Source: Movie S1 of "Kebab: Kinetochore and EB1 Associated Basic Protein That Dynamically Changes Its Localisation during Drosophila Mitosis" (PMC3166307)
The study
The authors found Kebab (CG31672), a previously uncharacterised protein, in a screen for proteins that bind the microtubule plus-end protein EB1. They examine where it is in cultured Drosophila S2 cells and what happens without it.

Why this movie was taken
To follow Kebab in a live cell during mitosis. The S2 line stably expresses Kebab-GFP and mCherry-α-tubulin (microtubules); no drug or RNAi treatment is mentioned. Spinning-disc confocal, room temperature. Layout: green channel top left, red top right, merge bottom left, bottom right empty. The colour key is not given. The spindle-shaped green signal in the first frame suggests that green shows tubulin and red shows Kebab, the reverse of the fluorophore colours; this is an inference. The printed clock runs from 0 to 22 min 30 s over 46 frames, about 30 s apart. Scale bar 5 µm.

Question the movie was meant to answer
Where is Kebab in the cell at each stage of mitosis, and do its position and intensity change relative to the microtubules?

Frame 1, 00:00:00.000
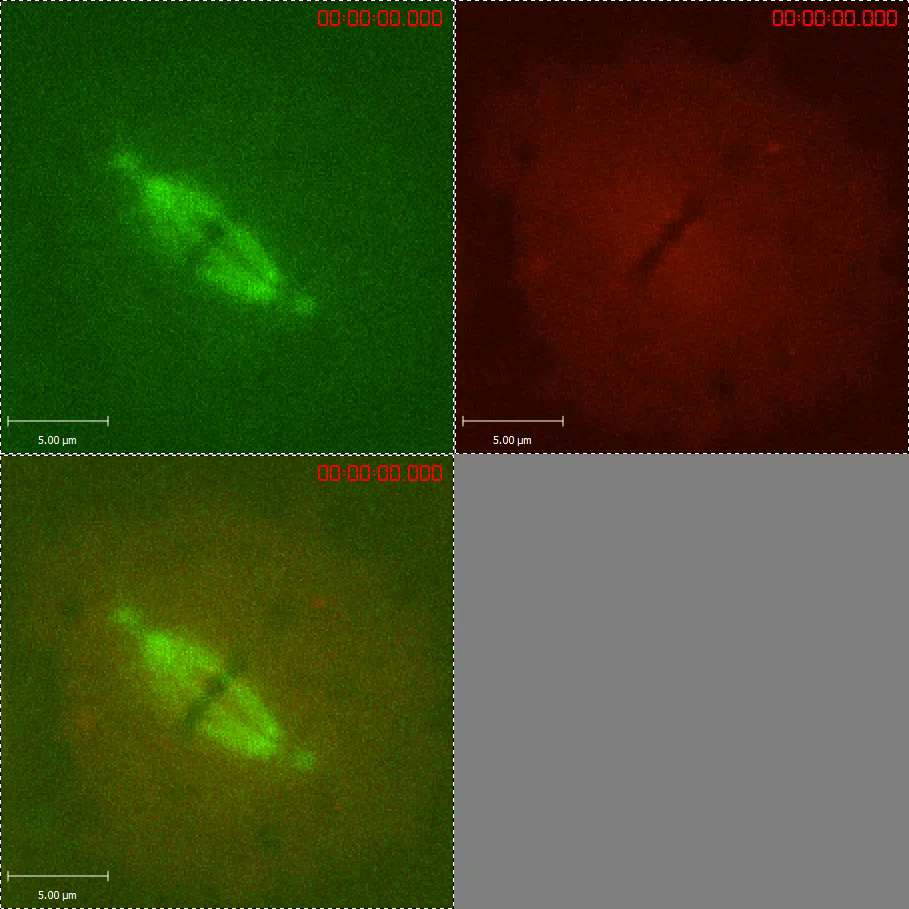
This S2 cell is in metaphase, holding its chromosomes at the spindle equator before separating them. Tubulin (channel identity inferred from the spindle shape) forms a bipolar spindle with dense fibre bundles on either side of the equator, probably kinetochore fibres. A small tubulin focus lies just beyond each pole, probably a centrosome loosely attached to the fibres, as is common in S2 cells. The chromosomes are unlabelled, but the compact plate they form, about 5 µm across and at right angles to the spindle axis, excludes both proteins and so appears as a dark bar.

In general, spindle microtubules grow and shrink at their plus ends, where EB1 recruits partner proteins. Kinetochores hold those ends until the checkpoint is satisfied; then cyclin B and securin are destroyed, sister chromatids part, and the remaining microtubules reorganise for cytokinesis. Because Kebab binds EB1, it might be expected on growing tips, kinetochores or the spindle, and mitotic exit could change that binding.

At this moment Kebab is dispersed in the cytoplasm, but it forms a broad haze over the spindle region, nearly twice as bright there as in the outer cytoplasm. It shows no clear fibres, kinetochore dots or pole foci, and the haze spreads wider than the tubulin fibres. It could be weak microtubule binding, a thicker cell centre, or soluble protein in a region free of organelles. The movie will test whether Kebab redistributes as division proceeds.

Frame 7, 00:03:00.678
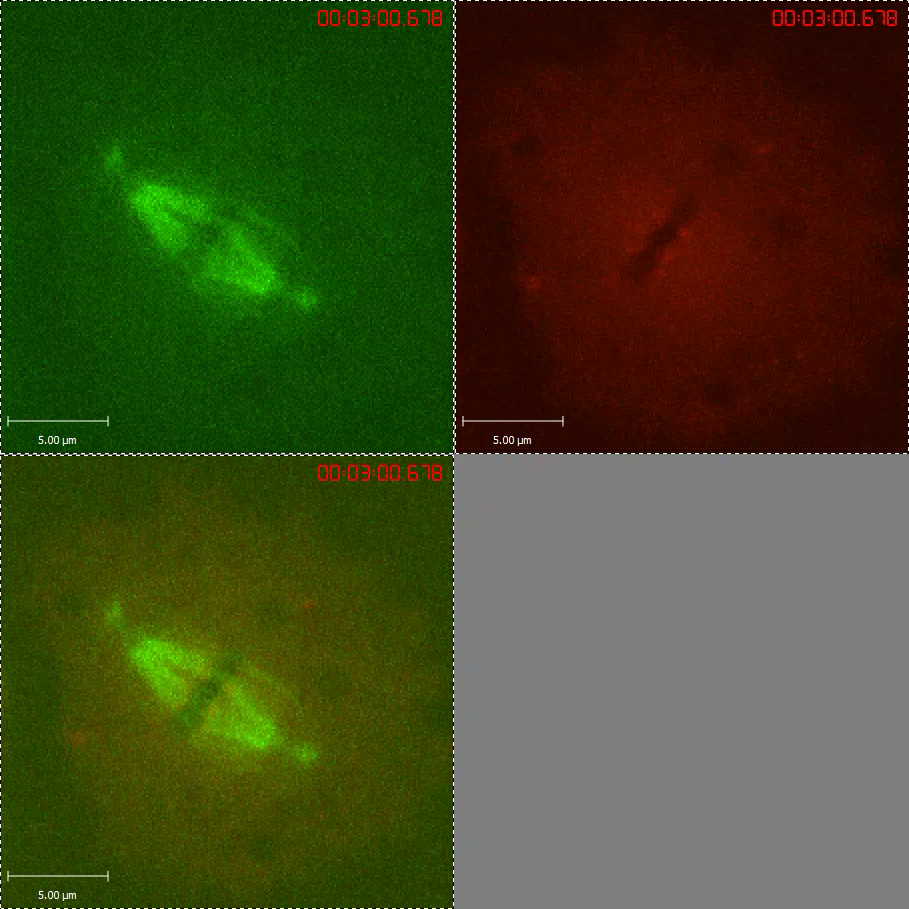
The cell spends most of these three minutes still in metaphase, holding a steady-state spindle whose pole-to-pole length barely changes. By the end it may be just starting anaphase. The chromosome plate remains one dark bar, but it now looks broader, and the tubulin-poor gap between the half-spindles is wider. That could be the first parting of sister chromatids, although a plate tilting in the optical section would look similar. Meanwhile the two tubulin halves have become more wedge-shaped, and faint microtubule bundles bow around one side of the plate, probably non-kinetochore fibres running past the chromosomes.

Kebab remains mainly cytoplasmic and does not mark these fibres or the poles. In the current frame, though, faint Kebab dots appear along the edges of the plate, where kinetochores should be. They are barely above noise, so recruitment is only a possibility. If it is real, the dots should strengthen and travel poleward with the chromosomes.

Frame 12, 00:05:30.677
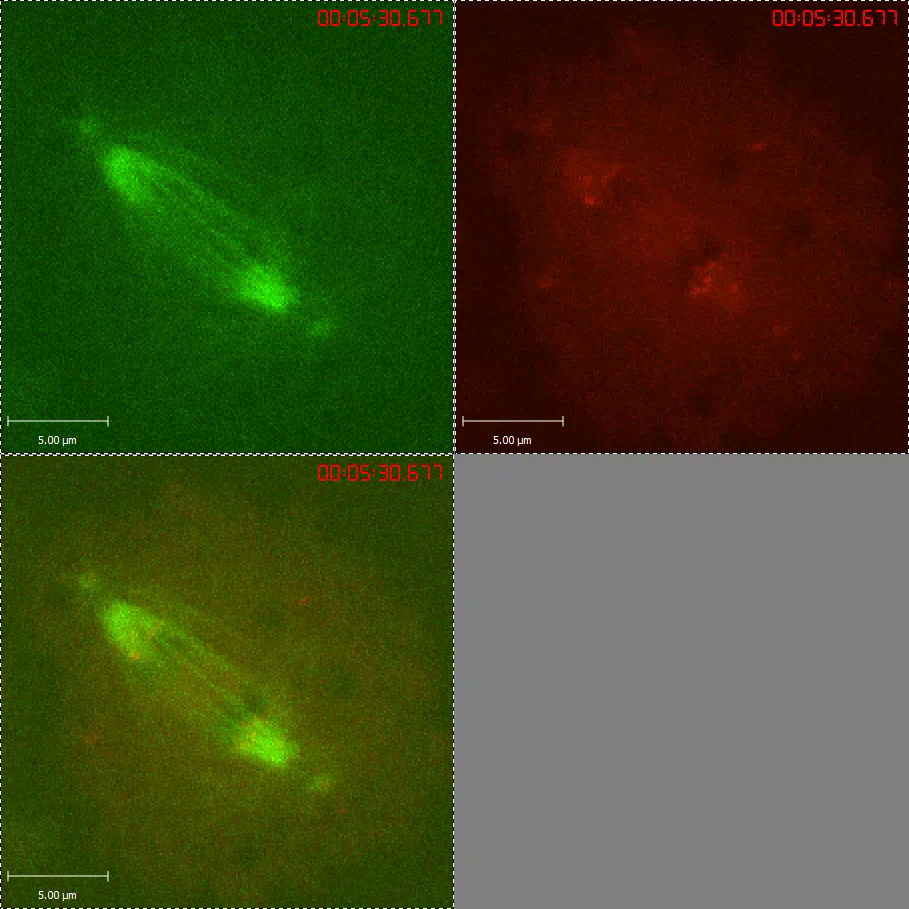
The cell has now entered anaphase: separase has presumably cut cohesin, and the sister chromatids are moving to opposite poles. The dark plate widens, then splits at about 4 min into two chromosome-excluded zones that keep separating. Each half-spindle's tubulin shrinks to a compact cap as kinetochore fibres shorten (anaphase A). Meanwhile the poles move about 3 µm further apart (anaphase B), and thin microtubule bundles span the gap, probably interpolar fibres sliding apart. In other S2 cells anaphase A and B also run together (PMC3080273).

Kebab dots strengthen as the plate parts and form two clusters, about 7 µm apart by the end. They lead the dark chromatin on its poleward side, as kinetochores would, so the faint dots noted earlier now look real. Without a kinetochore marker, this remains inference. In the last half-minute a second, fainter pool appears: Kebab begins to show at both presumed centrosomes. Kebab does not coat the fibres as tubulin does, which argues against general microtubule binding at this stage, and much of it stays cytoplasmic. The timing suggests that mitotic-exit dephosphorylation, as Cdk1 activity falls, promotes its recruitment, but the movie does not test this.

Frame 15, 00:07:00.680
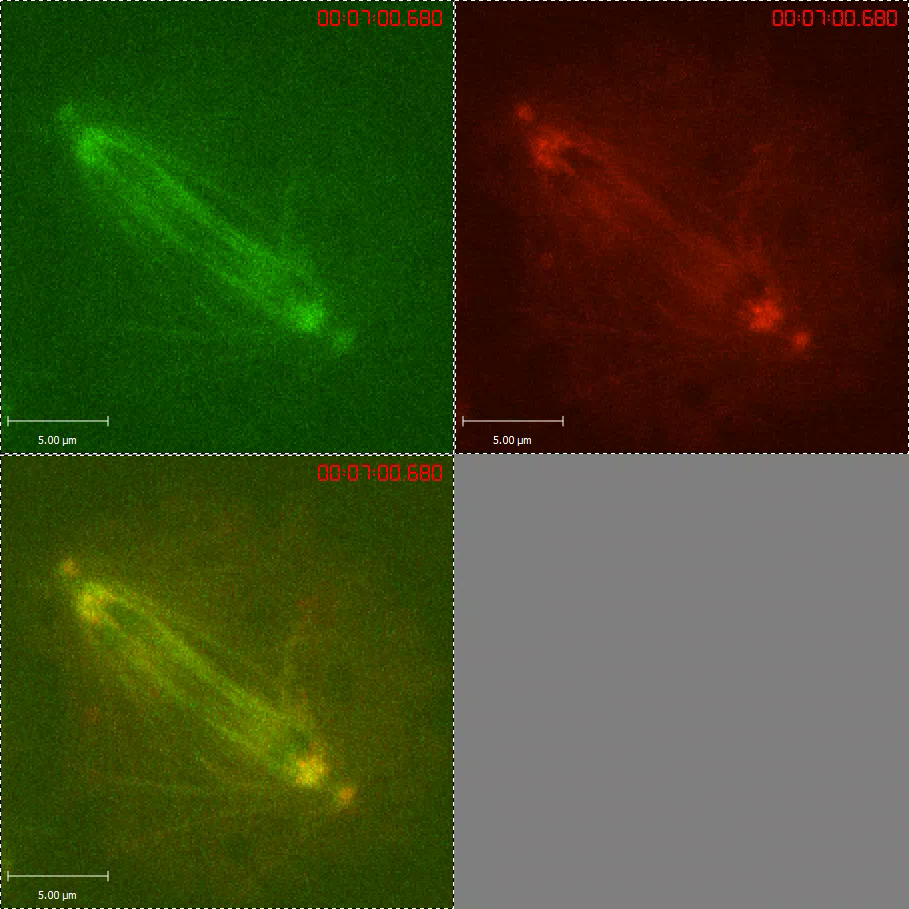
The cell is now in late anaphase, finishing chromosome-to-pole movement while the spindle elongates. Kebab's paired clusters move from about 7 to 13.5 µm apart, while the presumed centrosomes gain only about 2.5 µm, so both anaphase A and B contribute. Kinetochore-fibre tubulin shrinks to small caps, and long bundles persist between the dark chromatin masses, probably interpolar microtubules sliding apart. Thin fibres also now reach into the cytoplasm, as astral microtubules do when Cdk1 activity falls.

Kebab redistributes stepwise. Its presumed kinetochore clusters brightened first; the faint centrosome pool then grows about fourfold, and from 6:30 to 7:00 Kebab lines the interpolar bundles and some astral fibres. The tubulin caps dim as Kebab brightens, so channel bleed-through cannot easily explain this. Cytoplasmic Kebab begins to fade while the cell's total signal stays nearly constant, suggesting recruitment of existing protein. Early in anaphase Kebab did not coat the fibres, so general microtubule binding appears only now. Mitotic-exit dephosphorylation may increase Kebab's affinity for microtubules or EB1, but this remains untested.

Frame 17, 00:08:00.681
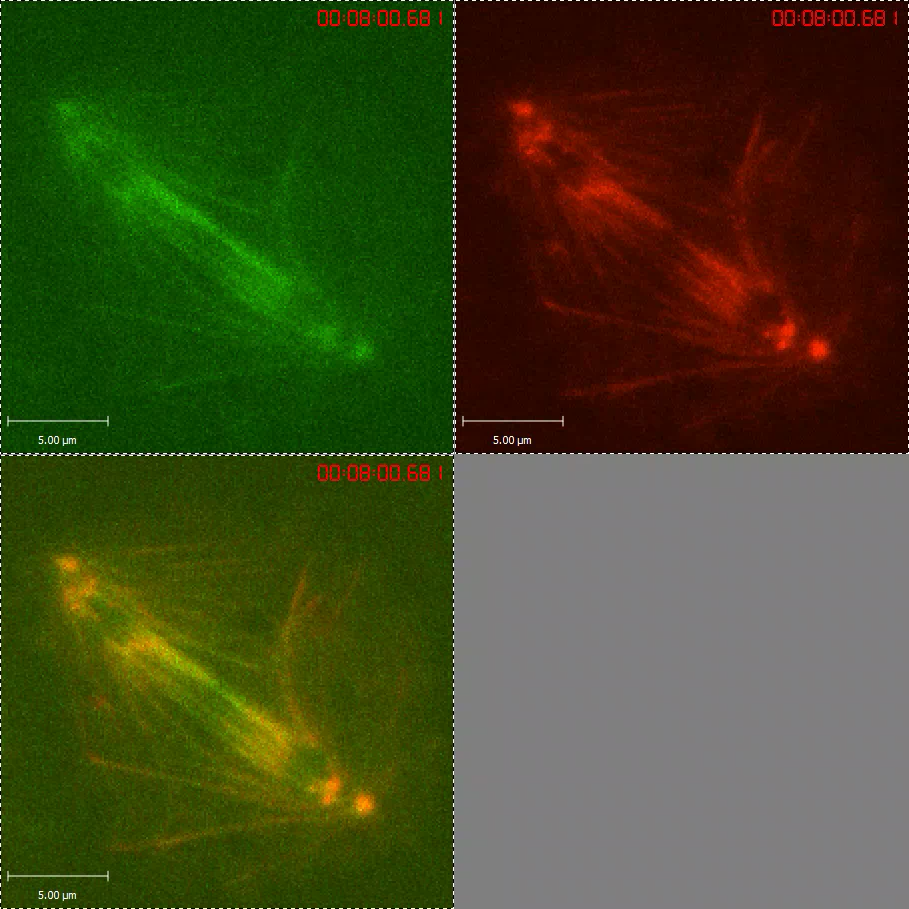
The cell is late in anaphase, turning its spindle into a central array between the two chromosome sets. The presumed kinetochore clusters move from about 13.5 to 16 µm apart, while the centrosomes gain only about 1.2 µm, so anaphase A is still contributing alongside elongation. Tubulin fades from the kinetochore-fibre caps and concentrates in interpolar bundles that now end bluntly just inside the chromatin, probably as their pole-side ends lose their anchorage.

Kebab keeps draining gradually from the cytoplasm and coats these bundles and the astral microtubules along their length, while the centrosomes and clusters stay bright. This looks like lattice binding rather than plus-end comets, though frames 30 s apart could miss comets. Kebab is sparse at the equator. Tubulin runs through there, but it too falls by about 40% across the array, so fewer microtubules account for much of this dip so far. In other S2 cells in anaphase, EB1 lies as puncta at the equator and often throughout the half-spindles (PMC3080273), so following EB1 alone would not predict a Kebab-poor equator. Midzone crosslinkers may be blocking Kebab, or its binding may begin nearer the poles.

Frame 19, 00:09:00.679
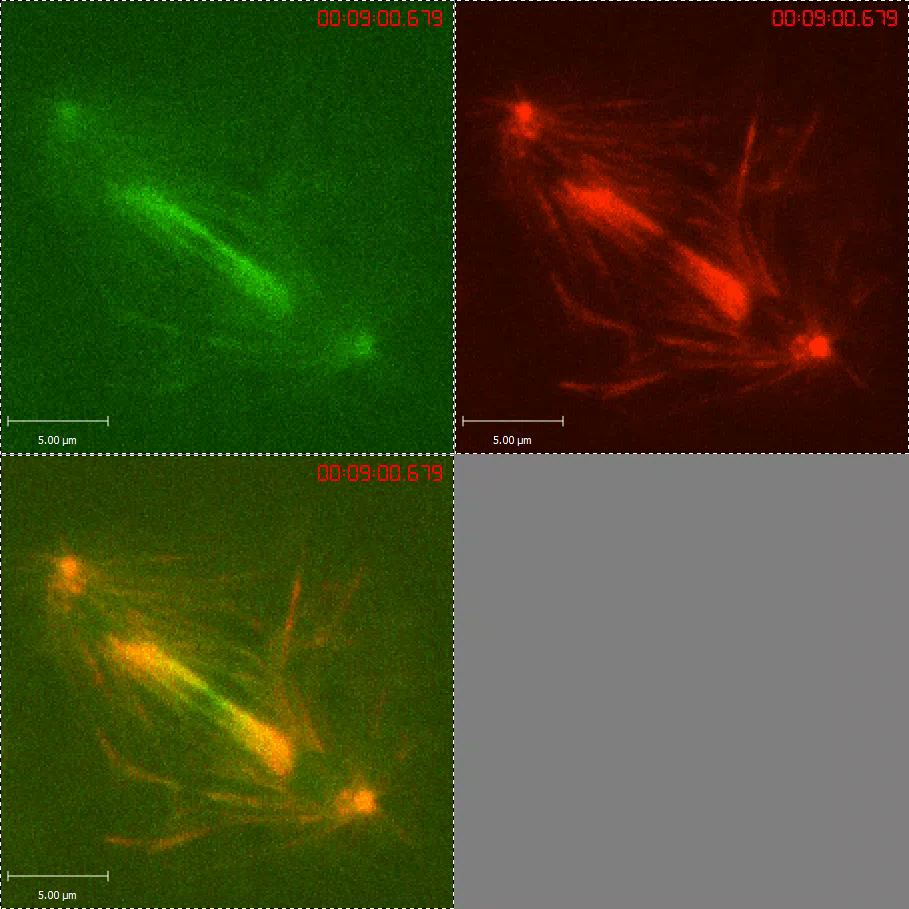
The cell is passing from late anaphase into telophase: the poles have stopped separating, and the central spindle is compacting. The centrosomes stay about 19 µm apart, while Kebab's presumed kinetochore clusters close the last gap and nearly merge with them, so the final poleward movement is anaphase A alone. Between the dark chromatin masses, splayed interpolar microtubules gather into a narrow, roughly 11 µm bundle with a slim waist. Midzone crosslinkers probably bundle them. A contractile ring is unlikely to be squeezing this waist, because the cell outline, traced faintly by unbound tubulin, is still about 14 µm wide at the equator and has not clearly narrowed.

Kebab brightens strongly on both halves of this bundle, more than tubulin does, so bundling alone cannot easily explain the gain. It is richest toward the chromatin-facing ends, presumably the minus-end side, and the centrosomes now carry Kebab-decorated asters. The equatorial gap stays about 1.5 µm wide but deepens: Kebab falls to about a third of its level on the flanks, while tubulin falls only to about 60%. Fewer microtubules therefore no longer explain all of it, which strengthens the case for local exclusion from the antiparallel overlap.

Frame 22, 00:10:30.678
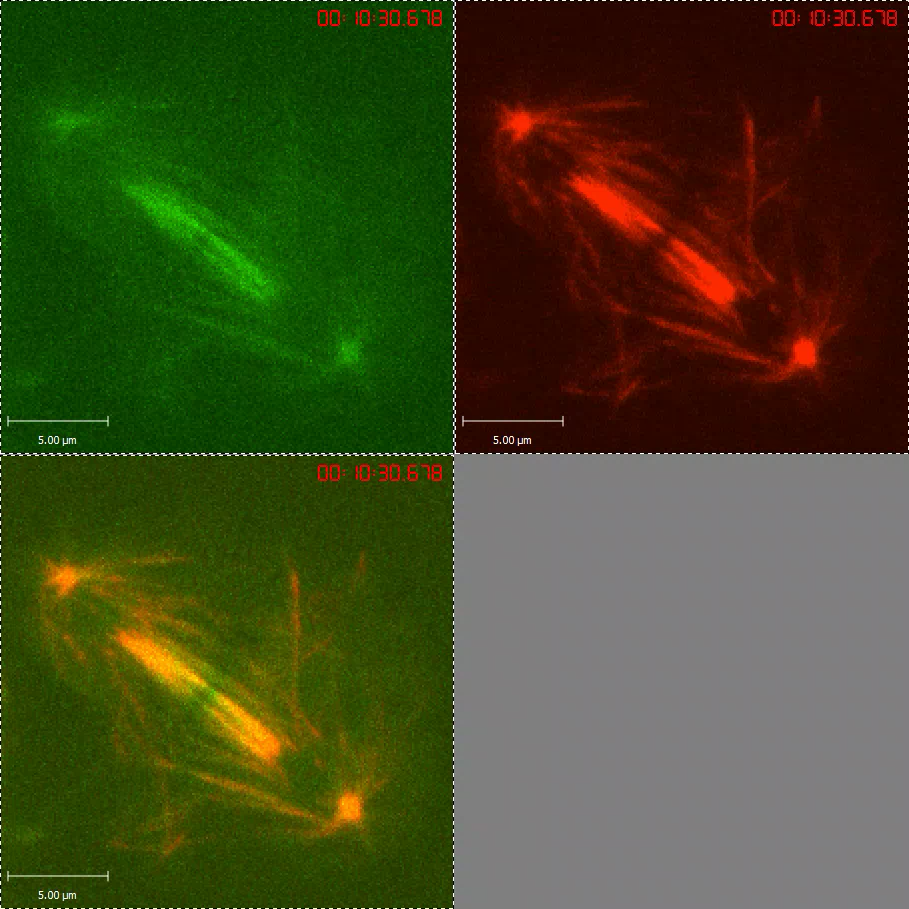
The cell is in telophase, compacting its central spindle into a stubbier, more orderly array and beginning to change shape. The centrosomes have stopped separating and draw about 0.5 µm closer, while the interpolar bundle shortens from roughly 11 to 10 µm, probably as microtubules are trimmed at their chromatin-facing ends. Its slim waist fills out into parallel strands of tubulin, as lateral recruitment of microtubules would do.

The cell margin, outlined by unbound tubulin and the remaining diffuse Kebab, draws in by about 0.7 µm on one side of the equator, while the opposite side hardly moves in tubulin. This may be the start of one-sided furrowing, but the cell is still about 13 µm wide there.

Kebab now fills each half-bundle more evenly, right up to a sharp equatorial gap that narrows to about 1.2 µm. The antiparallel overlap may be shortening, or Kebab may be spreading toward plus ends. Tubulin is still about a third lower in the gap, though strands cross it, so fewer accessible microtubules probably add to the exclusion.

Kebab's presumed kinetochore clusters are no longer distinguishable from the centrosomes, each now a single bright focus with a Kebab-decorated aster. Some asters' long fibres run toward the equator, where they could help position a furrow.

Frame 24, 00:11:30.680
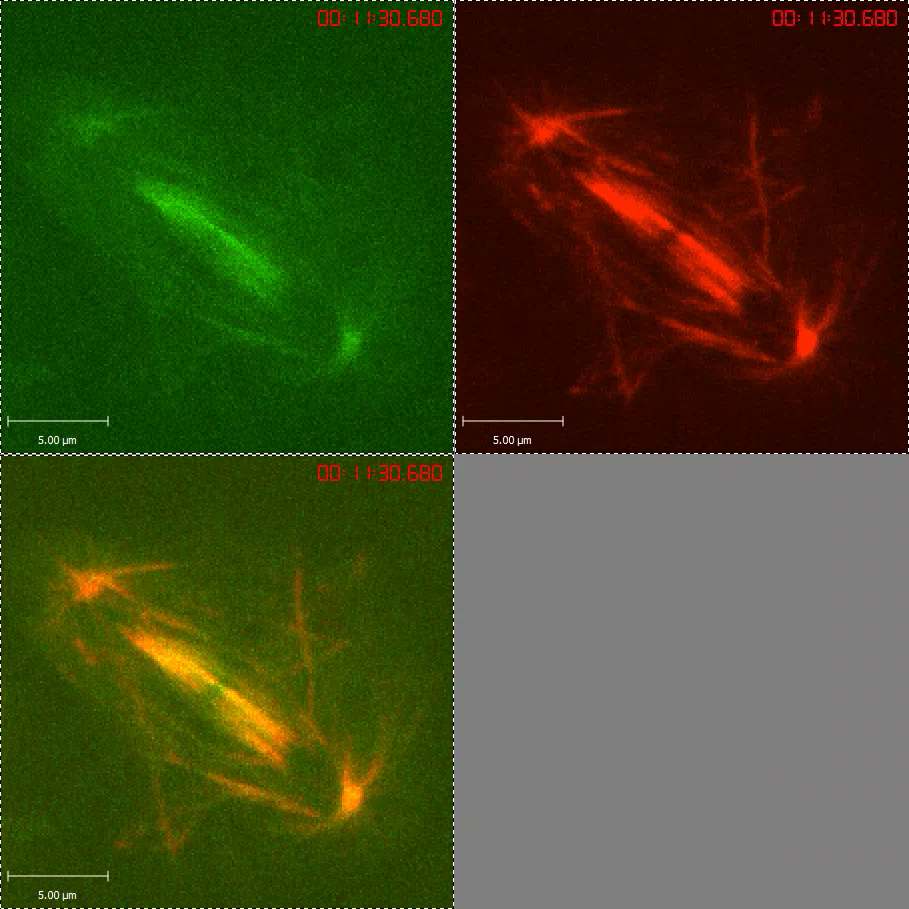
The cell remains in telophase, drawing its centrosomes inward around a central spindle that has briefly stopped shortening. Their separation falls from about 18.2 to 16.8 µm, mostly because one moves, while the interpolar bundle stays near 10 µm. The shortening is therefore in the spaces holding the dark chromatin, not in sliding at the overlap. The cell itself stays about 24 µm long, so the centrosomes are leaving the polar cortex rather than being carried in by shortening daughters. Astral pulling at the poles may be easing; however, the more mobile centrosome also blurs in both channels, so part of its movement could be a tilt out of the optical section. The cell margin on one side of the equator continues to draw in slightly.

Kebab still coats both half-bundles, though less intensely, and one half frays into strands at its chromatin-facing end, as if microtubules there are losing lateral bundling. The equatorial gap narrows to about 1 µm. Tubulin recovers there to about three-quarters of its level on either side while Kebab stays below half, so scarce microtubules explain less of the gap and local exclusion from the overlap fits better. Kebab-decorated astral fibres persist, but fewer run from the blurred centrosome toward the bundle.

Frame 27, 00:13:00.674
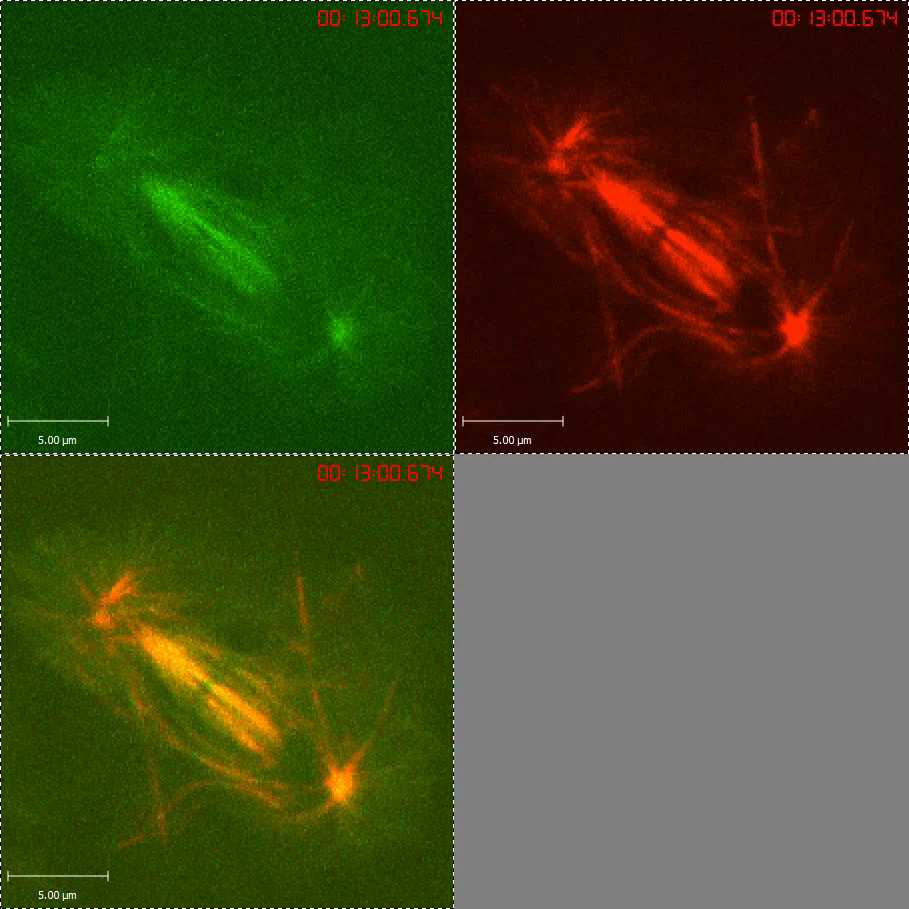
The telophase cell keeps drawing its centrosomes inward while one side of its equator furrows. Centrosome separation falls steadily from about 16.8 to 14.7 µm, and both now move, one about one and a half times as far as the other. The less mobile one stays sharp in Kebab, so inward movement is probably real there; tilt could still exaggerate the other's path, because its tubulin focus is almost lost. The ends of the cell do not follow, so the centrosomes are withdrawing from the polar cortex, as they would if poleward pulling on the asters were easing.

The central bundle also trims from about 10 to 9.3 µm. On the side where the margin is drawing in, now about 5.5 µm from the bundle, several peripheral Kebab-decorated bundles bow around it. The advancing cortex may be gathering them, or the converging poles may be bending them. The opposite margin stays about 7 µm away, so ingression is lopsided. Its outline comes from diffuse protein, not a membrane marker.

Kebab stays on both half-bundles, one of which opens into two strands with a groove that tubulin partly shares, suggesting loosened lateral bundling. Its narrow equatorial gap persists while tubulin still crosses, so exclusion survives this remodelling.

